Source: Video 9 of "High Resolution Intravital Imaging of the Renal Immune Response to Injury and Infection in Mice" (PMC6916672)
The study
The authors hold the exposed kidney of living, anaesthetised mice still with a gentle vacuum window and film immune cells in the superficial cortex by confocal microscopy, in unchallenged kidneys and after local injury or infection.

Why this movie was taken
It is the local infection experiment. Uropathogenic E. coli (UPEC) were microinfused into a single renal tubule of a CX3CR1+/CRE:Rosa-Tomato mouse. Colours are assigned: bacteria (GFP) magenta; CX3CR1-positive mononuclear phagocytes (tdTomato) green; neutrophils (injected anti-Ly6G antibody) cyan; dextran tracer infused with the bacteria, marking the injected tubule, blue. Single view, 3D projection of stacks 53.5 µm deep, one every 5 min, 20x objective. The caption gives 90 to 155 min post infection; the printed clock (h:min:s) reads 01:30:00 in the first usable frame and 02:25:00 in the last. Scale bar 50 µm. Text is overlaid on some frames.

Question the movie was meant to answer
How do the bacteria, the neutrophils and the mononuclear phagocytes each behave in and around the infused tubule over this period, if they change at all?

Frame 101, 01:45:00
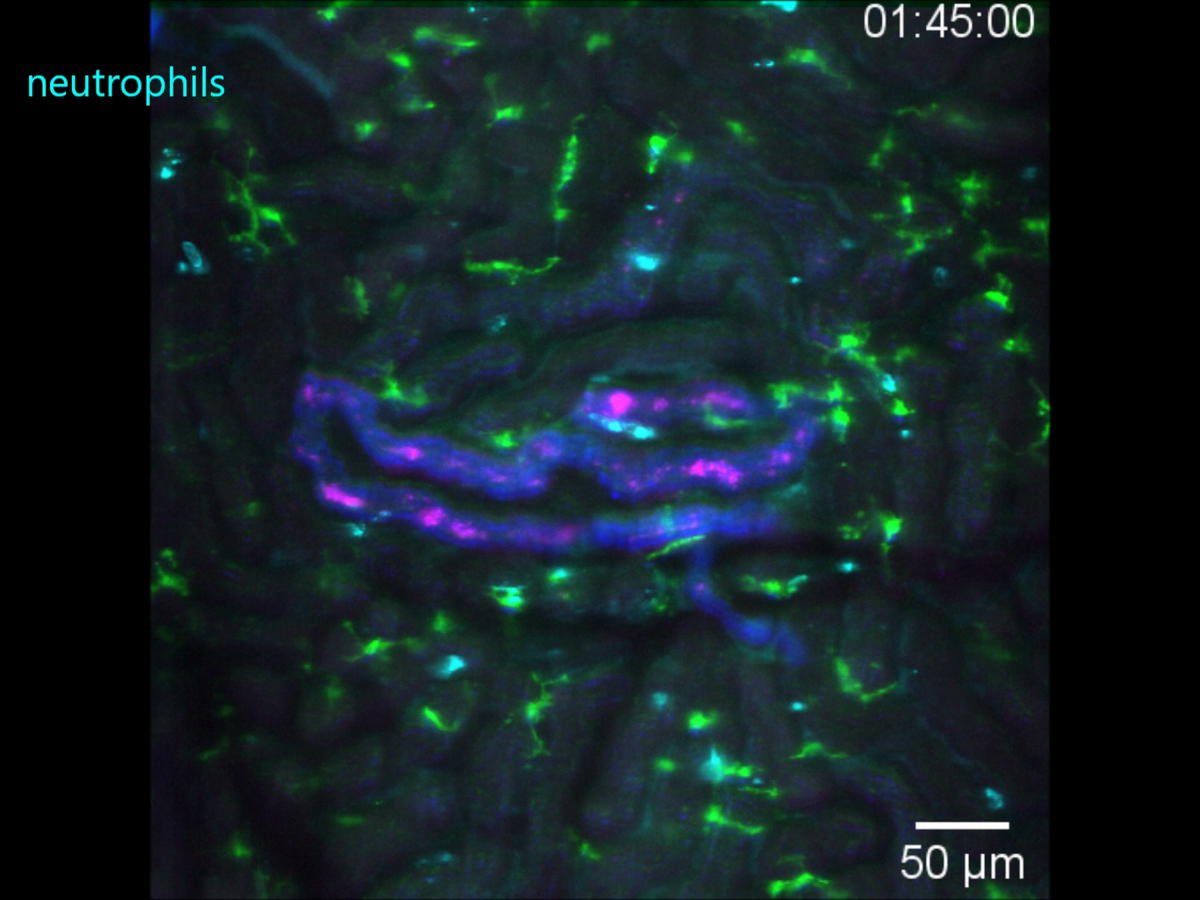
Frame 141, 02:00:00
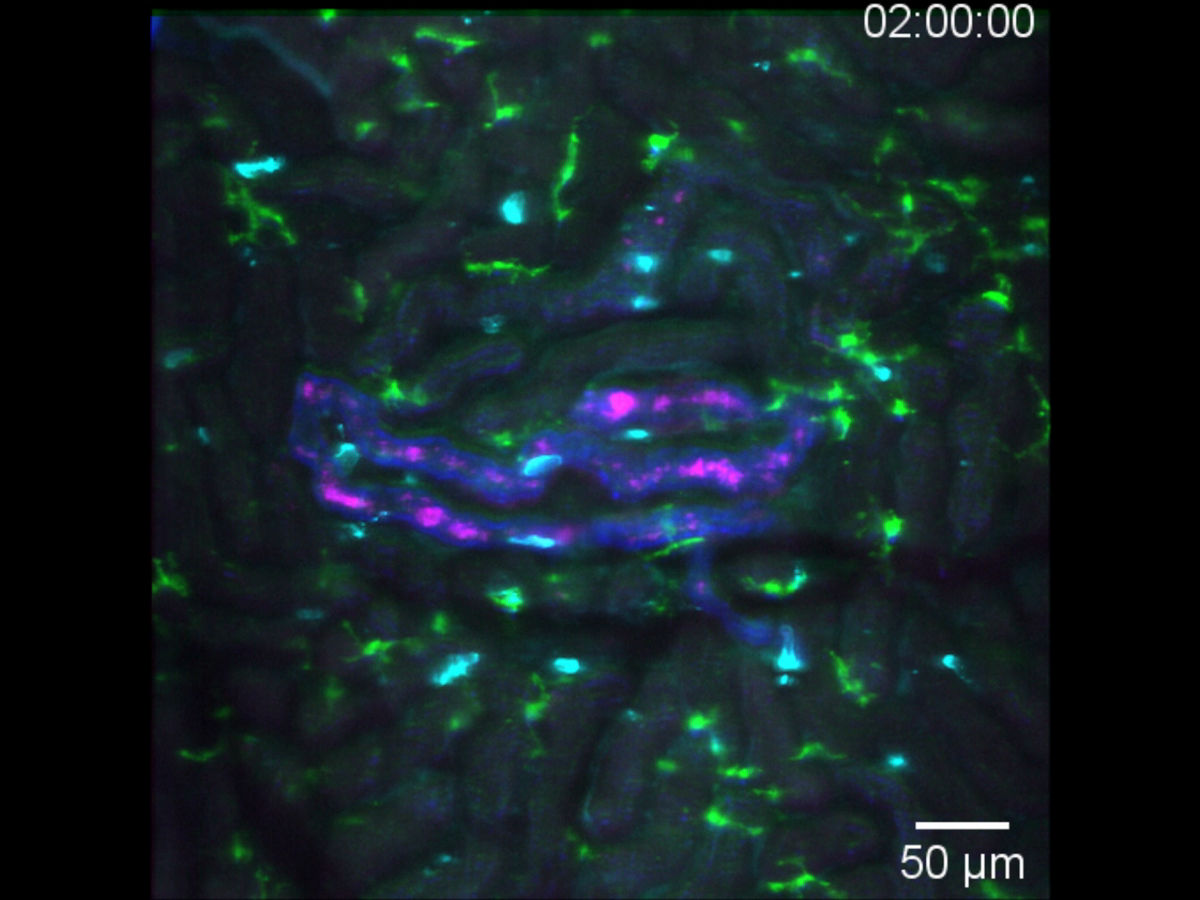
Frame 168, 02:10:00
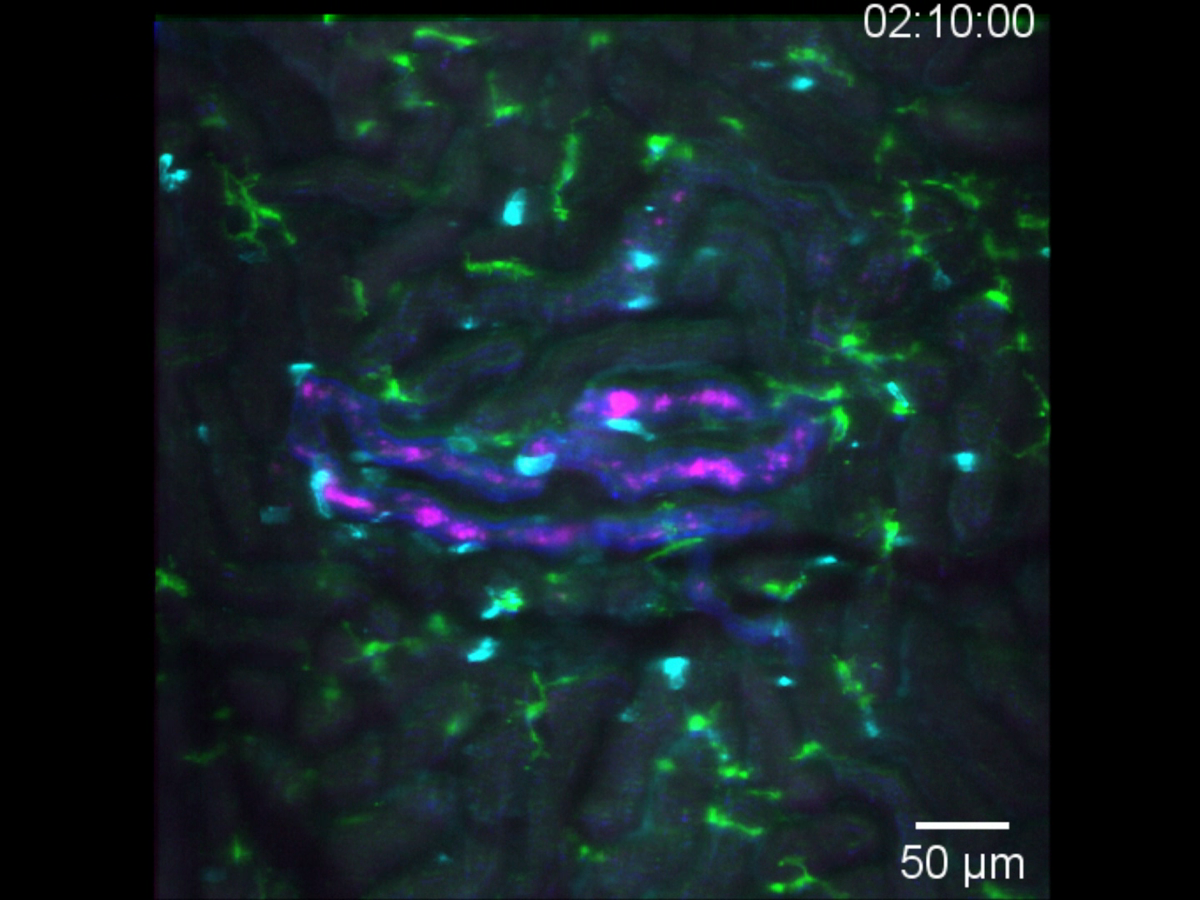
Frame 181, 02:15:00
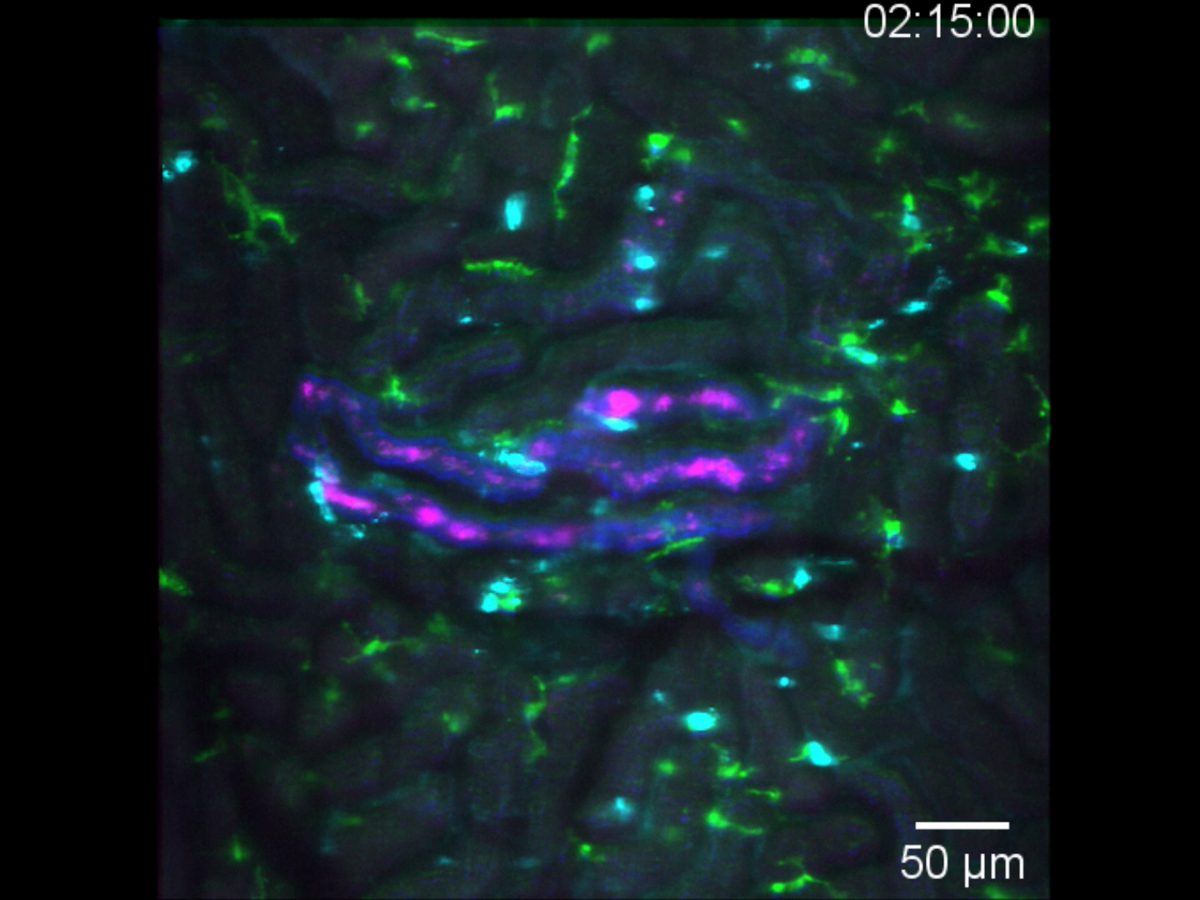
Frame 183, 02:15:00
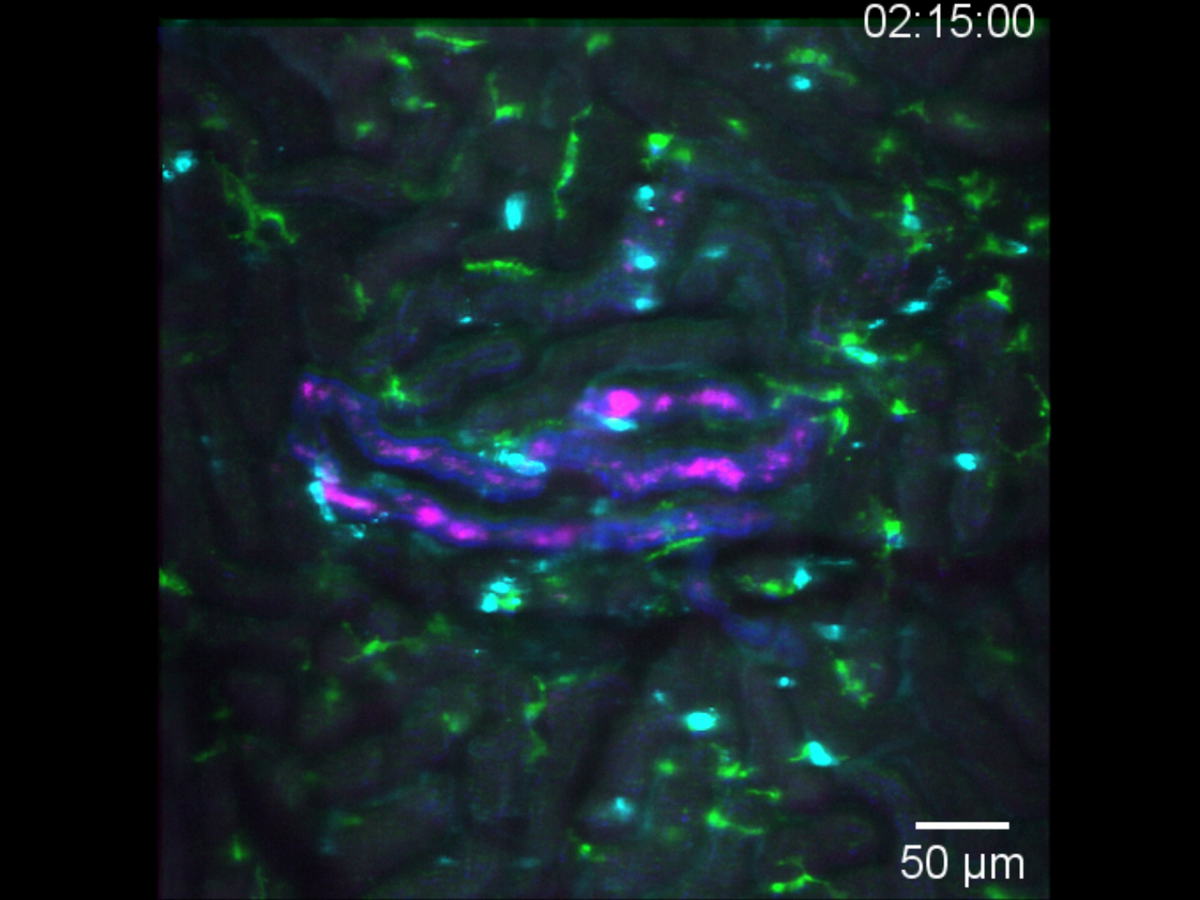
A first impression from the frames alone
Mononuclear phagocytes dim or fragment selectively beside the infected tubule. Seen: about five phagocytes within roughly 30 µm of the infected limbs lose most of their tdTomato in place, and two break into specks from about 02:20. Most distant phagocytes keep about three quarters of their signal, and the thin phagocyte lying against the lower limb stays bright. When the movie cross-fades back to 01:30, the lost bodies return at the same sites without doubled outlines, so they did not walk away. Known: the reporter is Cre-activated Rosa-Tomato, so switching off the CX3CR1 promoter would not remove tdTomato within an hour. Inference: membrane rupture, pyroptosis or other death, engulfment, or displacement in depth. A toxin, epithelial distress signals or neutrophils could be the cause. This outcome for the resident cells is absent from the authors' on-screen conclusion.

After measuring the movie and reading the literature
Kidney sentinel cells vanish beside infected tubule
In one filmed mouse, five bright immune sentinel cells lying within 30 µm of a kidney tubule filled with E. coli dimmed or broke into specks in place within an hour, while six equally bright cells there and most cells farther away remained, although the authors called this cell network unchanged.

Resident CX3CR1-positive phagocytes form a standing network around kidney tubules. The authors concluded that it stays stable while bacteria grow and neutrophils arrive. Their own pixels show losses close to the infected tubule.

What cannot be tested comes first. There is no death dye, no z-stack and no phagocyte view of a sham-infused tubule: Video 12 shows blood only. The sample is one tubule in one mouse. The losses are clustered, and moving the tubule outline around the field gives an equal contrast in 3-12% of placements. The link to this tubule is therefore suggestive rather than firm.

I measured Video 10, the same recording without neutrophils, where registration and display are constant. Within 30 µm of the tubule, 7 of 14 phagocyte peaks fell below 60% of their starting signal, against 2 of 39 farther away. Among bright peaks it was 5 of 11 against 1 of 24. Six bright near peaks did not fall so far, and on the right side most near peaks were spared (6 of 9).

The five bright losses are abrupt. Two cells collapse between 100 and 115 min, one at 120, and two from 140 min, turning into beads by eye; an automatic bead count did not confirm excess beading near the tubule. The cells fade where they stand while nearby unlabelled tissue keeps its structure, least convincingly at the kink. Figure 7 shows them at 60 min and absent at 180 min.

Neutrophils explain at most some of this. Four of five cells had lost over 30% before any neutrophil came within 10 µm in the 5-minute samples. The fifth had neutrophil signal beside it from the start and was covered by a cluster as it broke up.

Death is inferred. It is the most economical reading, and similar break-up appears on the damaged side of the sterile-injury movie: 7 of 31 against 3 of 52. That supports a real tissue response but argues against one specific to bacteria. A second infection movie, Video 11, neither confirms nor refutes it because the whole field fades.

The strain descends from CFT073, which kills macrophages in culture; the same infusion model in rats causes rapid oxygen loss. Toxin, ischaemia and infusion injury all remain open. The nearest opened paper is PMC5989160, in cultured cells. What is left as new is live local loss of resident kidney phagocytes beside an infected tubule, unreported in the source and not found in my searches.

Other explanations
1. Movement in depth or retraction with survival (about 20%). For: projection only; kink structure changes most (0.64); two more left-side cells at 42 and 52 µm also dim. Against: 53.5 µm projection, fading in place, beads, bright neighbours constant.
2. Neutrophils kill or engulf the cells (about 15% as the general cause; likely contributor for 1 of 5). For: the lower cell (511,601) has neutrophil-colour signal at about 2 µm from the start, and a cluster covers it as it breaks (area 0.35 to 0.82 from 120 to 140 min). Against: 4 of 5 fell below 70% before any detected neutrophil came within 10 µm; nearest sampled distance up to that fall was 31 µm (kink, 90-110), 16 µm (upper limb), 41 µm (782,393) and 11 µm (393,390, at 125 min). Visits between 5-min frames are not excluded.
3. Bleaching, display scaling, optical masking or chance clustering. Bleaching and scaling <5%: spared bright cells lie among lost ones. Chance placement of a cluster near this tubule is not excluded: spatial null p 0.03-0.12.
4. Dextran bleed: explains fading lumen patches, which were excluded (<5% for the cells).
5. If death: infusion or ischaemic injury rather than bacteria (about 40-50% as upstream cause). Distance to the brightest bacteria predicts loss weakly (Spearman 0.29-0.46, p 0.06-0.26, n=17, lumen peaks excluded incompletely).

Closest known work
Nearest opened: PMC5989160. CFT073 rapidly kills human and mouse macrophages in culture, haemolysin-dependent. Same bacterial lineage; left as new is loss of resident renal phagocytes live beside an infected tubule (5 bright cells, one mouse), with death unproven.
PMC6916672 (opened): source; same pixels, opposite conclusion.
PMC3044688 (opened): LT004 = CFT073 GFP+; rat tubule infusion, oxygen loss, capillary shutdown, epithelial leakage from 4 h; passages read show no phagocyte reporter.
PMC6914670 (opened): HlyA increases renal macrophages, assayed around 24 h; later, bulk, opposite direction.
PMC3365896 (opened): lymph-node macrophage fragmentation, attributed mainly to tissue preparation; resemblance only.
PMC7387347, PMC8550376, PMC5890162 (search openings only): haemolysin or virulence-factor dependent inflammasome activation or death in cultured cells.
All ten searches used; no equivalent in kidney infection found. Papers outside the open set were not reachable.

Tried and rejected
Neutrophil bleed into green: avoided with Video 10. Drift: ≤0.2 px. Global bleaching or gain: does not fit spared neighbours. Dextran bleed: four peaks excluded. Bead count: did not discriminate. Bacterial dose effect: weak, not significant. Spatial null by moving the tubule outline: only p 0.03-0.12, so the selectivity claim was lowered (a first attempt, a check, returned nothing). Video 11: field-wide fading. Video 12: phagocytes not displayed. Main-movie frame 235: not used, cross-fade.

